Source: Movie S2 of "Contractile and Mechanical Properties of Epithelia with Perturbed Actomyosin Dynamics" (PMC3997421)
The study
The authors change myosin or actin activity in the amnioserosa, the epithelium that fills the dorsal gap of the Drosophila embryo during dorsal closure, and use live imaging and laser cuts to study how its cells contract and respond mechanically.

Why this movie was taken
It is the example laser ablation for one genotype, ASGal4/UASMbsN300, in which a constitutively active myosin binding subunit of Myosin Light Chain Phosphatase is expressed in the amnioserosa to lower myosin phosphorylation. ECadherin-GFP (white, single panel) marks the cell boundaries. Cuts in the study were about 20 µm long, across the apical surface of 3-4 cells, mostly parallel to the anterior-posterior axis; image orientation is not stated for this movie. The printed clock runs from -2.4 s to 102.3 s, with zero presumably at the cut. This gives about 0.3 s per frame, whereas the caption says 0.5 s. Scale bar 10 µm.

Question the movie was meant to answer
How do the cell boundaries and vertices around a laser cut move over time in amnioserosa with lowered myosin phosphorylation, near the cut and further away?

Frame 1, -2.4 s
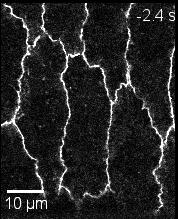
The amnioserosa is a single sheet of large, flat cells joined by E-cadherin junctions, and it is intact and about to be cut. Beneath each apical surface, an actomyosin network, unlabelled here, pulls on the junctions. In normal dorsal closure, its pulses shrink and relax the apical area, and net contraction helps draw the flanking epidermis together. Phosphorylation of the myosin light chain switches myosin on and the phosphatase reverses it, so constitutively active MbsN300 should leave less active motor; in other work it lowers phosphorylated myosin and slows these cells' contraction, although medial myosin foci remain early in closure (PMC12402285). The cut will test how much tension remains: initial recoil speed reflects tension relative to viscous drag, while the extent and time course of recoil reflect stiffness and viscoelasticity.

Before the cut, E-cadherin-GFP traces nearly continuous boundaries around cells roughly 35–40 µm long and 12 µm wide, so lowering myosin activity has not dissolved adhesion. The cells lie with long axes parallel; if these run mediolaterally, as is common in early closure, anterior-posterior lies across them. Many junctions zigzag slightly, holding up to a tenth more length than a straight line between vertices needs. That slack does not by itself show lowered myosin: the study's wild-type example has more ragged junctions, and only its cells with active myosin kinase have nearly straight ones. Cell stage and stretch therefore probably matter too, and one frame cannot measure force.

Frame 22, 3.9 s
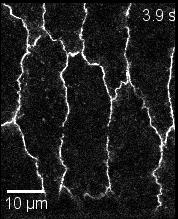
The cut has released tension along the cells' long axis, and the severed apical surface is springing apart, though not far. The central cell's two long junctions are broken at the same level, consistent with one cut running across it and into its neighbours, while the outer junctions of those neighbours stay continuous. The breaks begin as half-micrometre notches at 0.3 s, reach about 1.6–1.9 µm by 1.5 s and only about 1.9–2.4 µm by 3.9 s, so the opening is already slowing. Bleaching alone would not explain this, because the nearest vertex on one side of the cut has moved about 0.8 µm away from it. The central cell's far corners shift about 0.1–0.5 µm and the most distant vertices hardly move, so neighbouring cells and drag probably absorb the displacement.

Some tension therefore remains with lowered myosin phosphorylation, carried by residual active myosin, passive elasticity or both. In the study's wild-type example the breaks reach about 4.5 µm at the same printed time and nearby vertices recoil roughly 0.7–1.5 µm, so the small opening here fits lower tension. Higher drag could also slow it, and two single cuts with different cell shapes make this only suggestive. The kinks largely persist beside the cut, so the junctions mostly shift along with the recoiling surface.

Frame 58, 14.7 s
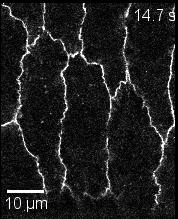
The recoil has nearly run its course, so the remaining tissue tension is now roughly balanced by elastic resistance around the cut. The break in one long junction widens by only about 0.5 µm in nearly 11 s, after opening 2-3 µm in the first 4 s, and the nearest vertices shift no more than about that. This early plateau weakens high drag as the main reason for the small opening, since drag alone would slow the recoil without stopping it. Low stored tension, resistance from intact cortex and neighbouring cells, or both fit better.

In the other severed junction, the free stretch on one side draws back up to about 1 µm while its far vertex barely moves, so slack junction probably crumples locally. Faint E-cadherin signal now reaches into this gap. It could be membrane rejoining or recovery from bleaching, and these frames cannot separate the two. The cut edges show no purse-string-like constriction or drawing together of neighbours, so wound contraction is not yet evident.

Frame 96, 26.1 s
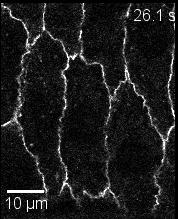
The outward recoil has stopped, and the severed ends now begin to come back together. The vertex nearest the cut stays within about 0.1 µm of its 14.7 s position, supporting a balance between remaining tension and elastic resistance there. In that vertex's own junction, however, the free stretch across the cut creeps back toward the break by nearly 1 µm, and the break narrows from about 3.2 µm to 2.4 µm by 24.3 s. In the other severed junction both free ends slide the same way by about half a micrometre, so the weak E-cadherin now entering that break is filling it more than movement is closing it; membrane rejoining or recovery from bleaching could do this.

The central cell's two ends also come about 0.5 µm closer, with both ends contributing. Residual myosin or delayed elastic recovery could drive these small returns, and E-cadherin cannot separate them. From about 25.5 s, junctions dim at one end of the cells while those at the far end sharpen, so the imaged section has started to move deeper. That makes the abrupt bridging of the breaks at 26.1 s unreliable, because uncut lateral membrane may be coming into view. The outlines show no ring-like rounding of the cut edges.

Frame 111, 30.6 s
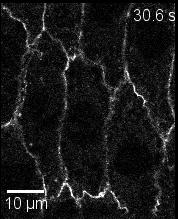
The cut cells remain close to mechanical balance in the plane, while their apical surface probably shifts or tilts in depth. The central cell's lower vertices stay within a few tenths of a micrometre, so the slight shortening seen earlier has not continued. E-cadherin dims and blurs along many boundaries, including uncut ones, yet sharpens at the cells' lower ends, where gaps in the boundary fill in. That opposing pattern favours a changing optical section over junction loss or assembly, and strengthens the focal caveat on the earlier shortening.

The vertex on the central cell's severed side junction appears to move about 2 µm away from the cut, mostly after 28 s. Renewed recoil is possible, but its neighbours barely move and its junctions blur, so a different depth of a sloping junction is more likely. An outer boundary also resolves into two tracks about 1 µm apart, probably folded or tilted membrane. Signal across the breaks stays faint, with no contractile ring-like closure visible.

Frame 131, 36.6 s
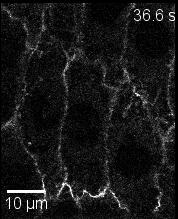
The cut cells hold their in-plane balance while the imaged section probably passes deeper through them, at least at the ends away from the sharp, scalloped junctions. Those junctions and their vertices stay within about 0.5 µm, whereas E-cadherin at the opposite ends dims and spreads. Rounded dark areas about 8 µm across stand out against faint cytoplasmic haze in several cells. These are probably nuclei excluding the GFP, which fits a section below the apical junctions better than junction disassembly.

From about 34.5 s, faint strands branch from the bright, kinked junction of a neighbouring cell. They are probably lateral membrane folds or thin protrusions coming into view; new cell contacts are less likely this quickly.

Signal now runs almost continuously along one severed junction and patchily along the other. Part of it may be uncut lateral membrane beneath the wound, a possibility to add to the earlier rejoining and bleach-recovery explanations. Neighbours do not converge, so contractile closure remains unseen.

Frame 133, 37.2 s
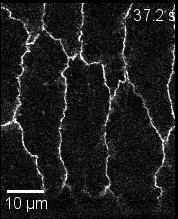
The cells keep their arrangement while the imaged section jumps back to the apical junctions, too fast and too widely for junction assembly. Within 0.6 s E-cadherin resolves into sharp, continuous boundaries across most of the sheet and the nuclear shadows disappear. This confirms that the earlier dimming was mainly loss of focus. The junctions at the cells' lower ends fade as the others sharpen, so the apical surface probably slopes deeper there. Refocusing is likeliest, though a brief embryo movement is possible.

The vertex on the central cell's severed side junction shifts about 2 µm back toward the cut, so its earlier outward displacement was a depth effect rather than recoil. The branching strands and paired tracks also resolve into single junctions, as expected of sloping or folded lateral membrane.

At this restored level the wound can be judged again. One severed junction is traceable throughout, at a bit over half its usual brightness where it was cut. The other keeps a short dim break of about 0.5–0.8 µm, down from 2.4 µm at 24.3 s. Its far free end now lies well over 1 µm nearer the cut than in the first seconds of recoil, so part of the break has closed by movement and not only by refilling. Resealing or bleach recovery could supply the rest.

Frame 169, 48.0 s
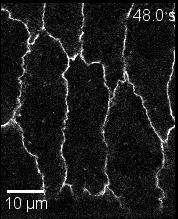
The central cut cell is slowly contracting across its middle while the last visible break closes. Its two severed side junctions bow steadily toward each other over about 10 s, one by about 0.8 µm and the other by about 0.3 µm, taking roughly a tenth off its width. Opposite movements rule out simple drift. The outlined apical area falls from about 405 to 383 µm², while the neighbour beside the more mobile junction widens.

Along the cell, the free end of the junction that still had a break advances a further half micrometre or so toward the cut, and the dim break there disappears by about 42 s. Elsewhere the end vertices shift only a few tenths of a micrometre. The cell is therefore drawing in slightly both across and along its axis. Residual active myosin could drive this, either as an ordinary apical pulse or as early wound contraction; in other work medial myosin foci persist in early closure despite MbsN300 (PMC12402285). Delayed elastic return is also possible, and myosin is not labelled here.

A separate dim stretch appears in the same junction about 5 µm from the cut, from about 42–45 s. It is not the cut itself. Sloping or uneven junction could cause it, and so could a weak junction: stable junctional gaps are reported in MbsN300 amnioserosa (PMC6291457).

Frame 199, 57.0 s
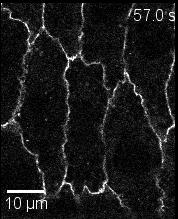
The central cut cell keeps narrowing, so the inward movement has now lasted about 20 s. Its severed side junctions approach steadily, each moving about 0.3–0.7 µm inward through the middle, and take off nearly another micrometre. The neighbour on one side widens, its far boundary almost still, so it probably yields passively. On the other side, the next boundary shifts the same way, so tissue movement may contribute there.

The side junctions remain wavy as they approach, which fits residual myosin in the medial apical cortex pulling them inward better than tightening along the junctions themselves. In other amnioserosa studies, pulses last a minute or more, so this could be one contraction phase or a slow wound response.

The lower vertices also move up to about 0.5 µm toward the cut, but E-cadherin sharpens there while dimming along one severed junction. That again suggests deeper focus on a sloping surface, so shortening is less certain than narrowing. No contractile ring is evident.

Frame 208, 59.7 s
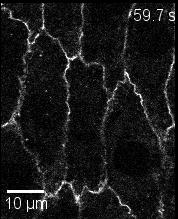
The cut cells hold their shape while the imaged section drops abruptly deeper, at least across their lower halves. Boundaries barely change until 59.4 s. Within the next 0.3 s, E-cadherin fades along the lower parts of both severed junctions and neighbouring boundaries, while the scalloped junction at the cells' lower ends fills in. A nucleus-sized dark area, about 10 µm across, also stands out in one neighbour, probably its nucleus excluding the GFP. Junction turnover would not be expected to do all this so quickly.

The deeper section shows that the central cell's end junction is continuous and dips to a bright vertex where another boundary joins, so the earlier gap there was out-of-plane junction rather than lost adhesion. The other end vertices stay within about 0.3 µm despite the step, which slightly weakens depth as the explanation for their earlier small shift toward the cut. Narrowing does not measurably continue, but this interval is too short to show whether it has stopped.

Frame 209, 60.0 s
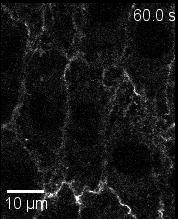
The cut cells are not visibly rearranging; the imaged section has dropped further, below the apical junctions across most of the sheet. Within 0.3 s, E-cadherin outlines at the cells' upper ends break into faint, broad, granular bands, far too quickly and widely for junction disassembly. The scalloped junction at the lower ends stays sharp, with vertices fixed to within about 0.3 µm, which argues against a large sideways shift and fits a surface that slopes deeper there.

The bands are probably lateral membrane. One uncut boundary above the central cell now appears as two strands, one offset about 2 µm, so its lateral wall is probably slanted or folded. Short strands also branch beside the neighbour's kinked junction, as they did near 34.5 s. Both severed boundaries remain faintly traceable at depth, consistent with walls persisting beneath an apical cut, although repair since the cut is also possible. Narrowing cannot be judged at this level.

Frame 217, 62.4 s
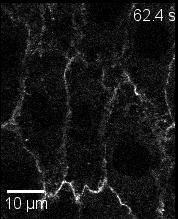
The cut cells hold their arrangement while the imaged section stays below the apical junctions for about 2 s, then steps part of the way back up. Until 62.1 s the boundaries only flicker. Within the next 0.3 s, E-cadherin sharpens along the central cell's side boundaries, its neighbours' outer boundaries and the scalloped end junction, while the boundary beyond that end fades, as expected if the surface slopes deeper there. The nuclear shadow in one neighbour persists, so the return is probably incomplete.

The short strands beside the neighbour's kinked junction fade with the step, again fitting lateral folds rather than new contacts. One severed boundary is now traceable along most of its length, but the other remains broad and faint through its middle, probably a slanted wall, so its apical repair cannot be judged. The end vertices stay within about 0.3 µm and the central cell's width is essentially unchanged, giving no sign of renewed recoil or rapid contraction.

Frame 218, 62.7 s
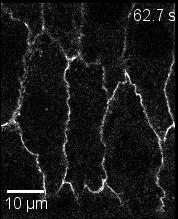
The cut cells keep their arrangement while the imaged section returns to the apical junctions, extending the partial step seen at 62.4 s. In 0.3 s, E-cadherin resolves into thin outlines across most of the sheet and the neighbour's nuclear shadow disappears, while the scalloped end junction loses its deep dips again. Junctions at the cells' upper ends are still blurred, so the return is not quite complete. As at 37.2 s, refocusing fits this far better than junction assembly.

Both severed junctions, including the one whose repair could not be judged, now carry nearly continuous E-cadherin across the cut level. Resealing is plausible, although recovery from bleaching remains possible. A dim stretch does persist in one of them, about 5 µm from the cut, so it marks a separate weak or sloping length of junction. The vertex on the central cell's side junction again appears 2–3 µm nearer the cut, repeating the earlier depth effect on a slanted wall.

The central cell is now about 10 µm wide at its middle, slightly narrower than at 57.0 s, so its narrowing was real and has not relaxed. Its lower ends also remain about 1 µm or more nearer the cut than before cutting, even though the focus has moved shallower again. That supports true shortening along the cell, with both axes contracting together.

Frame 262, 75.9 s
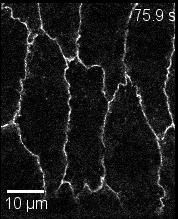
The central cut cell reaches its smallest apical outline, while the tissue along its axis keeps closing toward the cut. Its middle levels off at just under 10 µm and its outlined area near 335 µm², almost a fifth below the pre-cut value. The two severed side junctions shift by only about 0.2 µm in the same direction, so the narrowing has paused.

The ends have not paused. The vertex nearest the cut moves another 0.3 µm inward and is now back at its pre-cut position, so its recoil has been fully reversed. The central cell's other upper corners and the neighbour's tip move about 0.2–0.5 µm the same way, while the lower ends edge up to about 0.3 µm in the opposite direction. The most distant vertices move no more than about 0.2–0.4 µm along this axis. Opposed movements on the two sides exclude drift and indicate modest convergence on the wound, either a wound response or the tail of an apical pulse.

E-cadherin sharpens along junctions at the upper ends within the first 0.6 s, completing the return to apical focus, then holds steady, so focus does not explain most of this. The dim stretch in one severed junction stays about 5 µm from the cut line, while the cut level itself is bridged.

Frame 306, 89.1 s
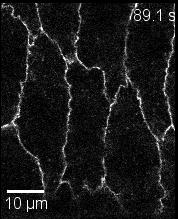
The central cell relaxes sideways while its upper end still draws toward the wound. Its severed side junction facing the kinked boundary bows steadily outward by about 0.6 µm over 13 s, while the opposite severed junction stays nearly still, so the cell regains about a quarter of its lost width and its outlined area rises from about 334 to 346 µm². The neighbour on that side narrows correspondingly as its kinked far junction holds position, which argues against whole-tissue drift across the cells. This fits a reversible apical pulse by residual myosin, or elastic recovery, better than steady constriction around the cut.

Along the cells, the vertex on that junction moves about 0.8 µm, past its pre-cut position, and the neighbouring corners on the same side move about 0.4–0.6 µm with it. Distant vertices shift about 0.3 µm the same way, so part is tissue movement, but the lower ends stay drawn in. The central cell therefore remains about 2–2.5 µm shorter than before the cut. E-cadherin dims along the cells' lower ends, as it did when focus moved shallower, so a slanted wall may add a little.

The dim stretch in this severed junction persists about 5 µm away from the cut, so it does not show incomplete repair of the cut itself. A sloping or intrinsically weak junction is likelier.

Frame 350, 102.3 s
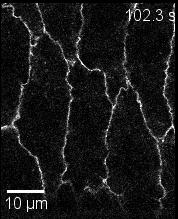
The central cut cell keeps relaxing sideways, so about half of its lost width is back as the movie ends. The severed junction that was bowing outward moves another 0.5 µm along most of its length, the opposite one stays nearly still, and the kinked far boundary barely shifts, so the neighbour between narrows. The outlined area recovers to about 358 µm², still an eighth below its pre-cut value. This strengthens reversible contraction or elastic recovery over sustained constriction around the wound.

The cell has not lengthened again. Its ends stay about 2–2.7 µm closer together than before the cut, and the vertex that first recoiled by 1.2 µm now lies about 1.4 µm on the wound side of its starting position. About 0.3 µm of the latest shift is shared by distant vertices, so it is partly tissue movement. The central cell's upper end and the neighbour across the still junction also move sideways together by about 0.3–0.5 µm, sharpening a step in that neighbour's outer boundary, probably slight local shear.

The cut level is bridged by E-cadherin in both junctions. The dim stretch about 5 µm away looks wavier and only slightly brighter, so it remains a thin or sloping length rather than a healing cut. By 102 s, a small early recoil has been followed by closure of the breaks and modest convergence along the cells. Whether an actomyosin ring helped cannot be seen with E-cadherin alone.

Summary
The amnioserosa is a sheet of large, flat cells joined by E-cadherin junctions and tensed by apical actomyosin. Here MbsN300 should leave less active myosin, yet boundaries are nearly continuous before the cut (-2.4 s), so adhesion persists. The severed junctions open by about 1.9–2.4 µm by 3.9 s, with the nearest vertex recoiling 0.8 µm, so some tension remained. Recoil peaks near 15 s, at about 1.2 µm for that vertex and 3.2 µm for the wider break. The breaks then close, partly because one free junction end moves about 2 µm back toward the cut by 48 s; E-cadherin bridges both by about 42 s. The central cell meanwhile contracts: its middle narrows from about 12.6 to 9.8 µm (26–70 s) and its outlined area falls from about 420 to 335 µm². It then regains about half the lost width by 102.3 s while staying 2–2.7 µm shorter. Gradual fading from 26 to 37 s and abrupt fading at 60–62 s reflect deeper optical sections, not junction loss. A contractile ring cannot be judged, because myosin and actin are unlabelled.

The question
Near the cut, boundaries separate by 2–3 µm, mostly within the first 2 s, and the nearest vertex moves away by 1.2 µm before a plateau by 14.7 s. The central cell's far corners move about 0.2–0.6 µm away from the cut, and the most distant vertices hardly move. The recoil then reverses: that vertex is back at its starting position by 75.9 s and ends about 1.4 µm on the wound side of it, while the lower ends move about 1–1.3 µm toward the cut. Distant vertices shift about 0.3–0.6 µm late, so part is tissue movement. Focal shifts invalidate apparent vertex motion at 30.6 and 62.4 s, but the convergence persists in sharp frames. In the study's wild-type example, breaks reach about 6 µm by 9.3 s, nearby vertices recoil about 0.7–2.3 µm, and both then return. Recoil is thus smaller here, as expected for lower tension, but one cut each cannot establish the cause. All clocks step 0.3 s although captions state 0.4 and 0.5 s, so speeds should not be compared exactly.

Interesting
1. The central cell contracts to about four fifths of its apical area, then partly widens while staying short. A residual medial myosin pulse, a wound response or delayed viscoelastic recovery could do this. Medial myosin foci persist in early closure with MbsN300 (PMC12402285), and normal pulses last 90–360 s (PMC4656187). Confidence is high in the movement, low in the cause. Imaging tagged myosin in full z-stacks, with uncut controls and Rho-kinase inhibition, would separate these.

2. The breaks are bridged within about 42 s, whereas in the wild-type example narrow gaps remain near 100 s. A smaller opening may simply reseal sooner, or bleached junction may recover over uncut lateral wall. Confidence is high in the returning signal, moderate in closure by movement, low in membrane repair. A membrane marker, a dye-entry assay and sub-ablation bleaching would test this.

3. One severed junction develops a lasting dim stretch about 5 µm from the cut, from about 42–45 s. It could be a sloping wall or a weak junction, since stable junctional gaps are reported in MbsN300 amnioserosa (PMC6291457). Confidence is high that it is separate from the cut, low in its cause. Three-dimensional imaging of E-cadherin and membrane, in cut and uncut cells, would distinguish these. The junctions' waviness is not diagnostic, since wild-type junctions here are wavier still.

